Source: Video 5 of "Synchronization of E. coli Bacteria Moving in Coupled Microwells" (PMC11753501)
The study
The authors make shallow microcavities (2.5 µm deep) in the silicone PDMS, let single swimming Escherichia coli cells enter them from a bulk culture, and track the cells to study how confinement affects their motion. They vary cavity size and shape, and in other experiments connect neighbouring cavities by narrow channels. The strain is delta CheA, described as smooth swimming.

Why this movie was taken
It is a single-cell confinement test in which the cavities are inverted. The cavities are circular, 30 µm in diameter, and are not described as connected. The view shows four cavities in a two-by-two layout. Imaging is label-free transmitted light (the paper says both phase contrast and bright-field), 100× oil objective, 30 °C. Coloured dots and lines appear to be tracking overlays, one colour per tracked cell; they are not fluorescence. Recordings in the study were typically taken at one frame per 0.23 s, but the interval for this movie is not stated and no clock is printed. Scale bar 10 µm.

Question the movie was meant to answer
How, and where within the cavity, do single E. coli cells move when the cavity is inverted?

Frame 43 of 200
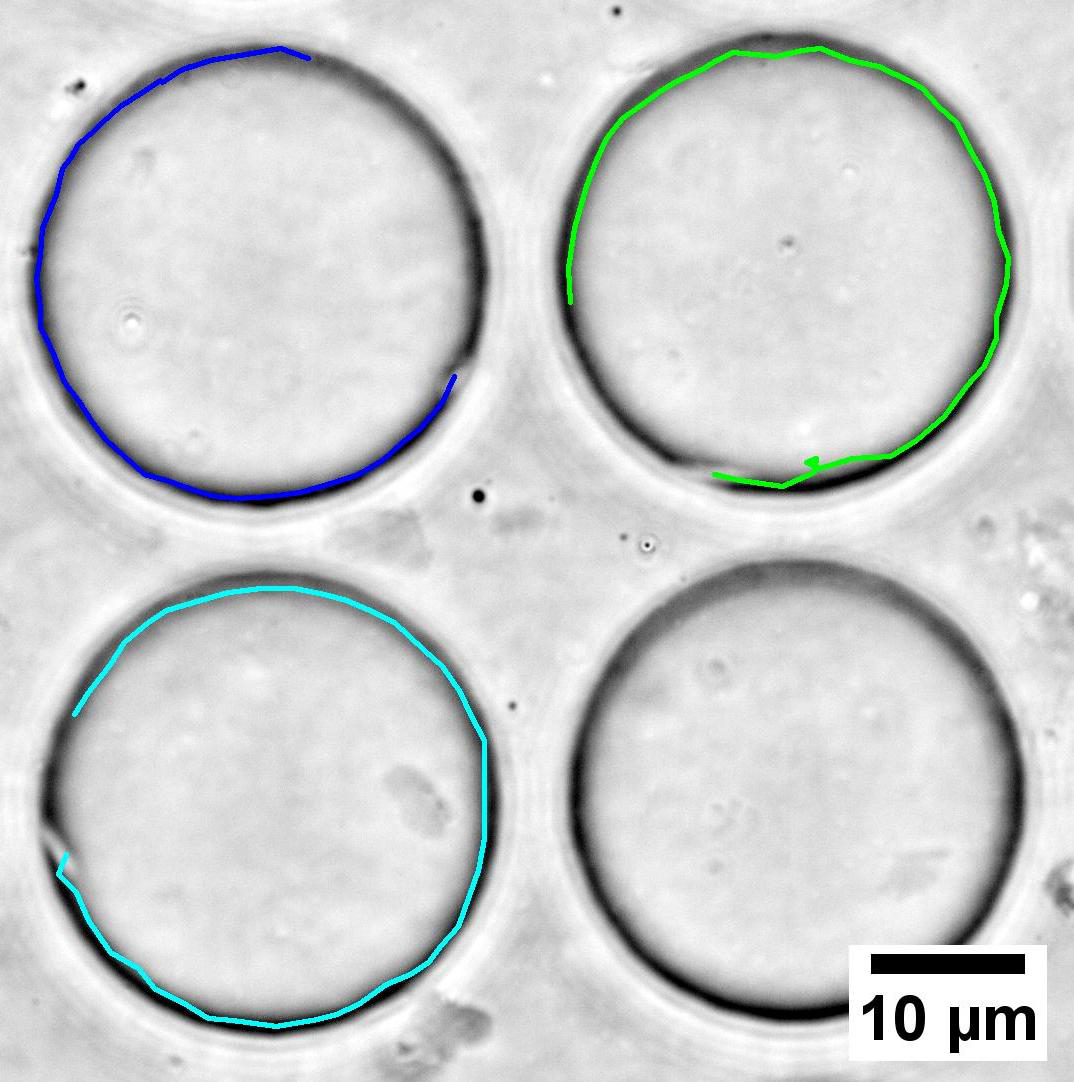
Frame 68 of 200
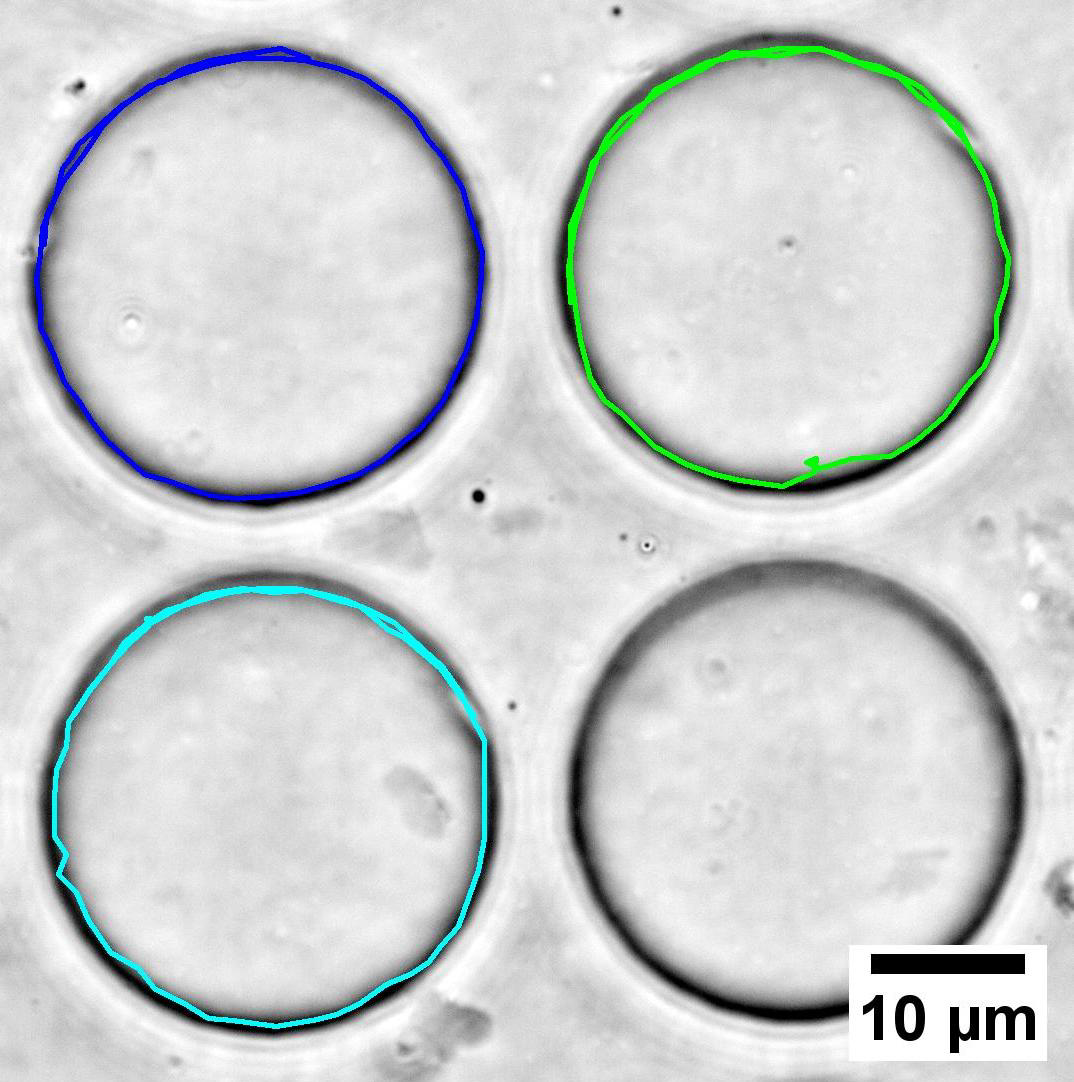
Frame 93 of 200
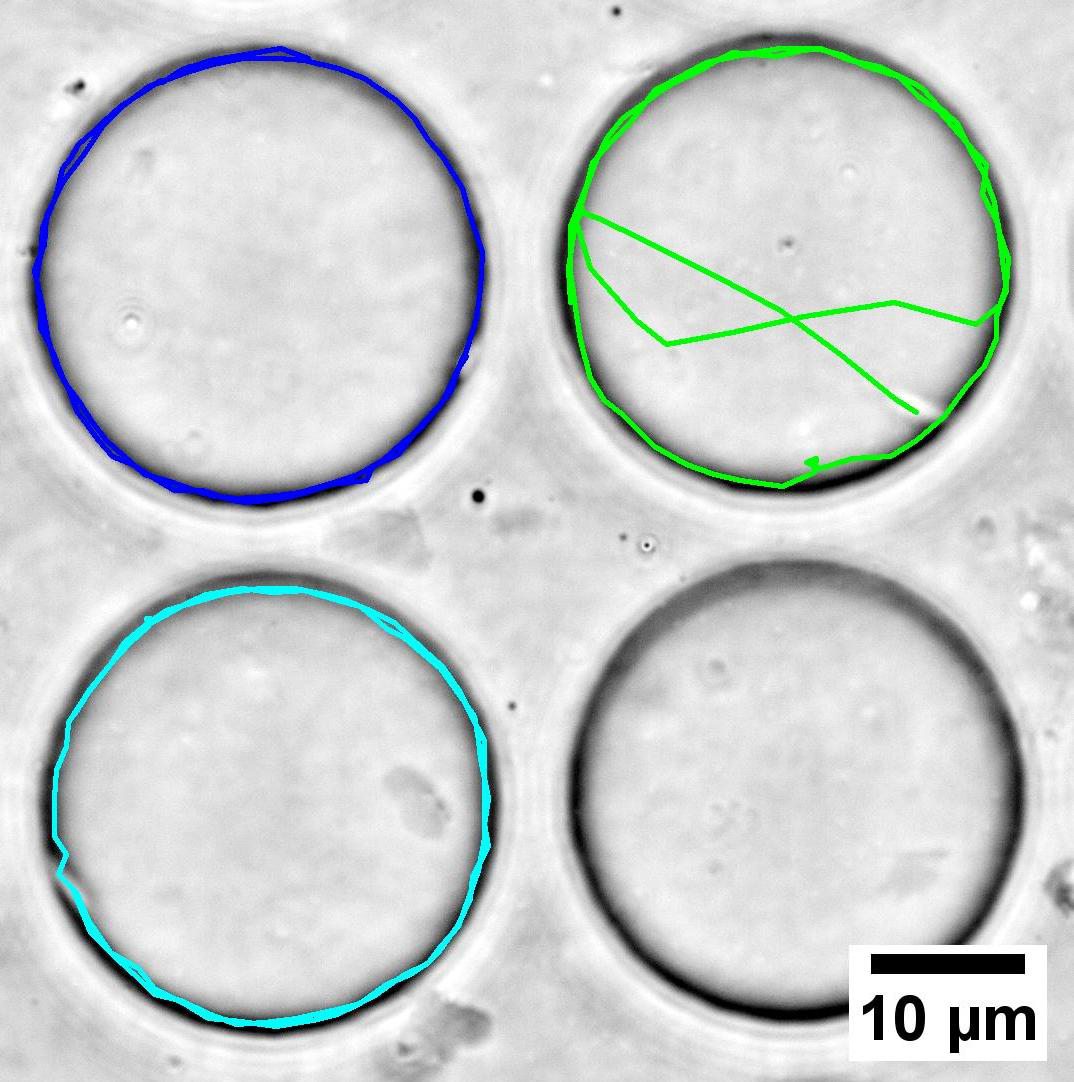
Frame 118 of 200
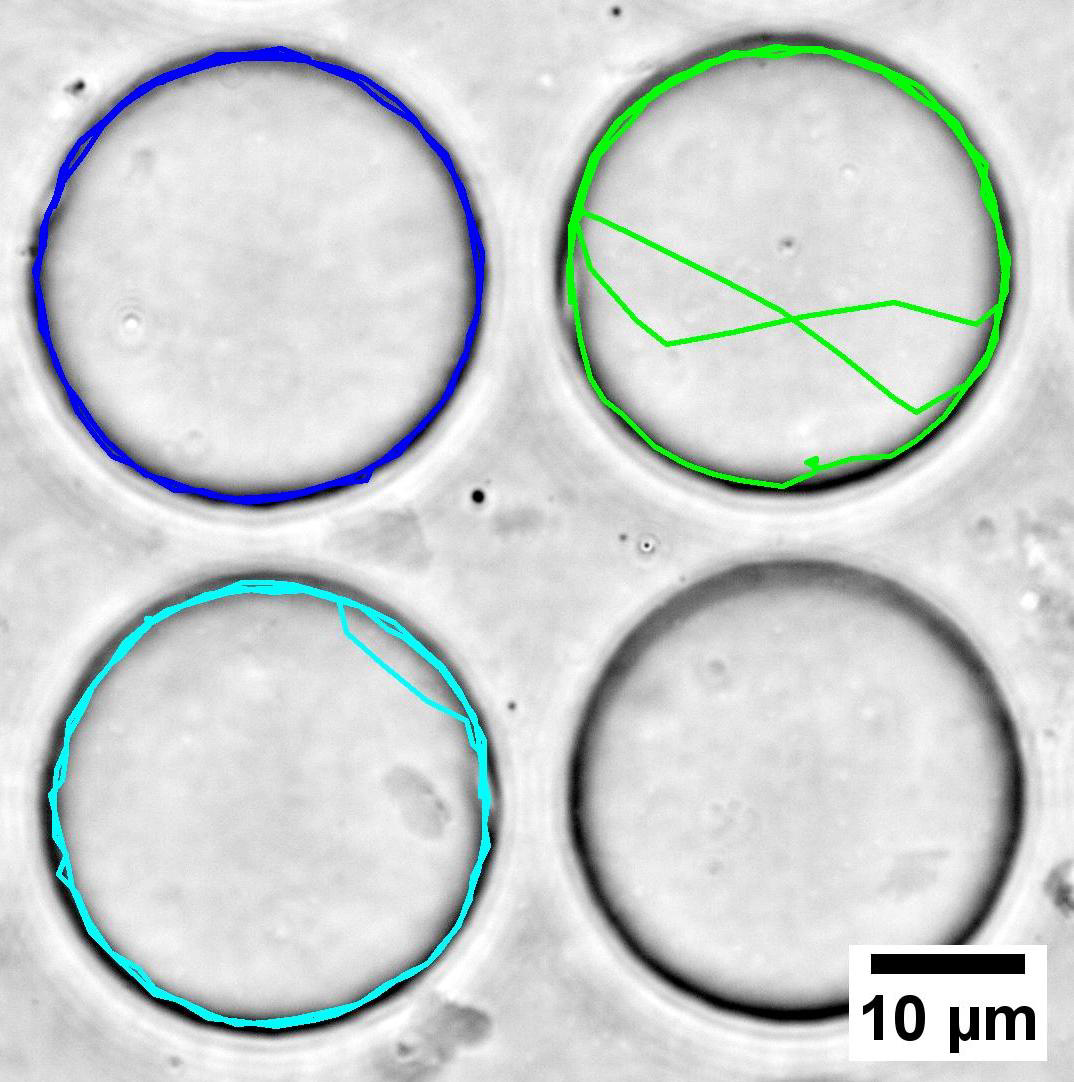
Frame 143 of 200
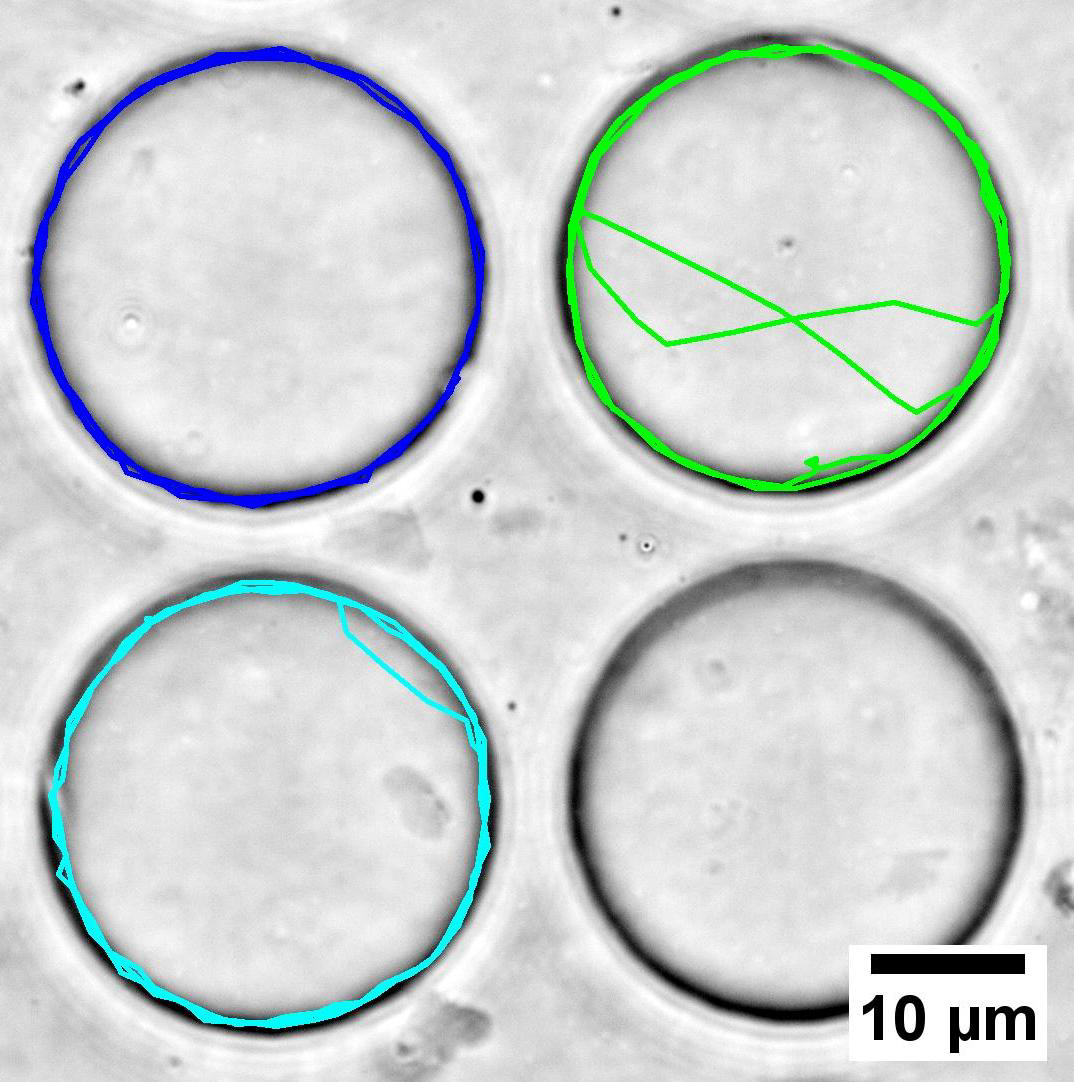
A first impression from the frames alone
A smooth-swimming cell turns sharply in the interior, halts at the wall and leaves roughly the way it came. Seen: about 4 µm from the far wall the cell slows and its path turns right by roughly 50 degrees with no side wall in contact. It then halts along the wall until about frame 86 and recrosses the cavity. Established: without CheA, CheY-P-driven tumbles are not expected, and jammed E. coli lacking CheY can reverse by bundle reorganisation without motor switching (PMC7326100). Inference: shallow confinement may destabilise the bundle even away from side walls, giving a mechanical substitute for a tumble. A floor or roof catch, residual switching, or a slow turn-round at the wall are alternatives, because flagella and the leading pole are unresolved.

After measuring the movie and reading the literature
Smooth-swimming bacterium stalls, then circles the other way
One of three filmed E. coli cells, from a strain that should not tumble, swerved in open fluid, stalled for about four frames at the wall of its round chamber, swam back out and then circled the wall in the opposite direction until the film ended.

Flagella, cell poles and depth are not resolved in these films, and no motor-locked strain or second cavity depth is shown with this one. The cause of the event is therefore untested; what follows separates what is seen from what is guessed.

E. coli lacking CheA should swim without tumbling. In inverted 30 µm cavities, one of three such cells nonetheless changes course abruptly, and the first reader's description holds. The cell crosses the cavity almost straight at about 5 µm per frame, then between frames 79 and 80 moves 1.8 µm and turns right by about 50 degrees, 4-5 µm from the side wall. Its rod image shrinks to a blob at that moment. It sits at the left wall within about 2 degrees of arc for frames 82-85 and swims back out within roughly 15 degrees of its incoming line.

The event also ended with a change the first reader did not list. The cell circled clockwise before it and counter-clockwise afterwards, for about 2.8 laps. The new direction is set at a second wall strike, at frames 93-94, where the cell arrives nearly head-on and turns left.

The interior turn needs no special cause. Cells in the 25 µm cavity of Video 6 turn right by a median of about 34 degrees per frame, and 16% of 153 sequences are at least as sharp. Renewed contact with the roof could produce it, although the straight approach is unusual. The stall and exit resemble a published mechanism: cells without CheY that jam can reverse as the running bundle rolls round the body, including liquid-grown cells under PDMS. A slow turn-round, brief adhesion or a residual tumble would look alike.

The counts limit the claim. Of three wall stalls noted in this film, one was followed by a switch. In Video 1 a lone cell also switched direction, with a visible swing off the wall, but it was picked for that reason, and seven long-tracked cavities showed no switch. Video 2 shows none in 347 frames. The speed gain after the switch is not general: the Video 1 cell slowed.

The paper says counter-clockwise cells are rare and may reflect wall slip. In the passages and figures examined it does not report switching. Because this cell ran both ways along one wall, slip alone is unlikely to have set its direction. That lasting switch, in two cells across two films, is all that remains beyond the known reversal.

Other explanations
1. Passive turn-round or brief adhesion at the wall with the bundle unchanged: about 30%. For: other stalls in the film ended without reversal. Against: near-reversed exit, which does not exclude it.
2. Ordinary tumble from residual motor switching: about 15%. For: abrupt turn with slowing. Against: strain described as smooth swimming. Not testable here.
3. Change of surface (roof to lid or bulk side) flips the apparent circling direction: about 15% for the switch. For: blob-like or faint cell at frames 79 and 87. Against: averaged cell images in the two phases are roughly mirror images with similar contrast, a weak test because overlays mask part of the cell.
4. Wall slip, the paper's suggestion for counter-clockwise cells: under 10% as the sole cause of this switch, because the cell passed the same wall both ways.
5. Bundle destabilised by shallow confinement away from walls (first reader): about 10%. One event, an ordinary angle, no depth comparison.
6. Tracking error or cell swap: under 3%; the body is followed frame by frame and no second cell enters.

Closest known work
PMC7326100 (opened), nearest: delta cheY E. coli that jam reverse without motor switching as the bundle rolls round, in swarms and in liquid-grown cells under a PDMS sheet. Same: no CheY-driven switching, stop, near-reversed exit, nearby surface. Different: flagella imaged there; no circular chamber; no lasting change of circling direction in the passages read. What is left as new is only that lasting change, in one cell here and one lone cell in Video 1.
PMC13078776 (opened by keyword): surface circling and sidewall alignment of E. coli in lanes, with tumbling cells.
PMC4438609 (abstract only): simulations in which wall slip sets circling direction.
PMC11753501 (source, opened): counter-clockwise cells noted as rare.

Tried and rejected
Frozen frames: none over 69-105. Frame-79 angle as exceptional: rejected. Faster circling as a property of counter-clockwise cells: rejected; the constantly counter-clockwise neighbour runs at 1.8 µm/frame, no faster than the clockwise one at 1.9-2.1, and the S1 cell is slower after its switch. Focus difference between phases: none obvious, weak test. First S6 linker mixed two cells; its pooled numbers were discarded. Automatic S1 direction counts are not used as a switching rate because several cavities hold more than one cell. First whole-stack script ran out of memory.

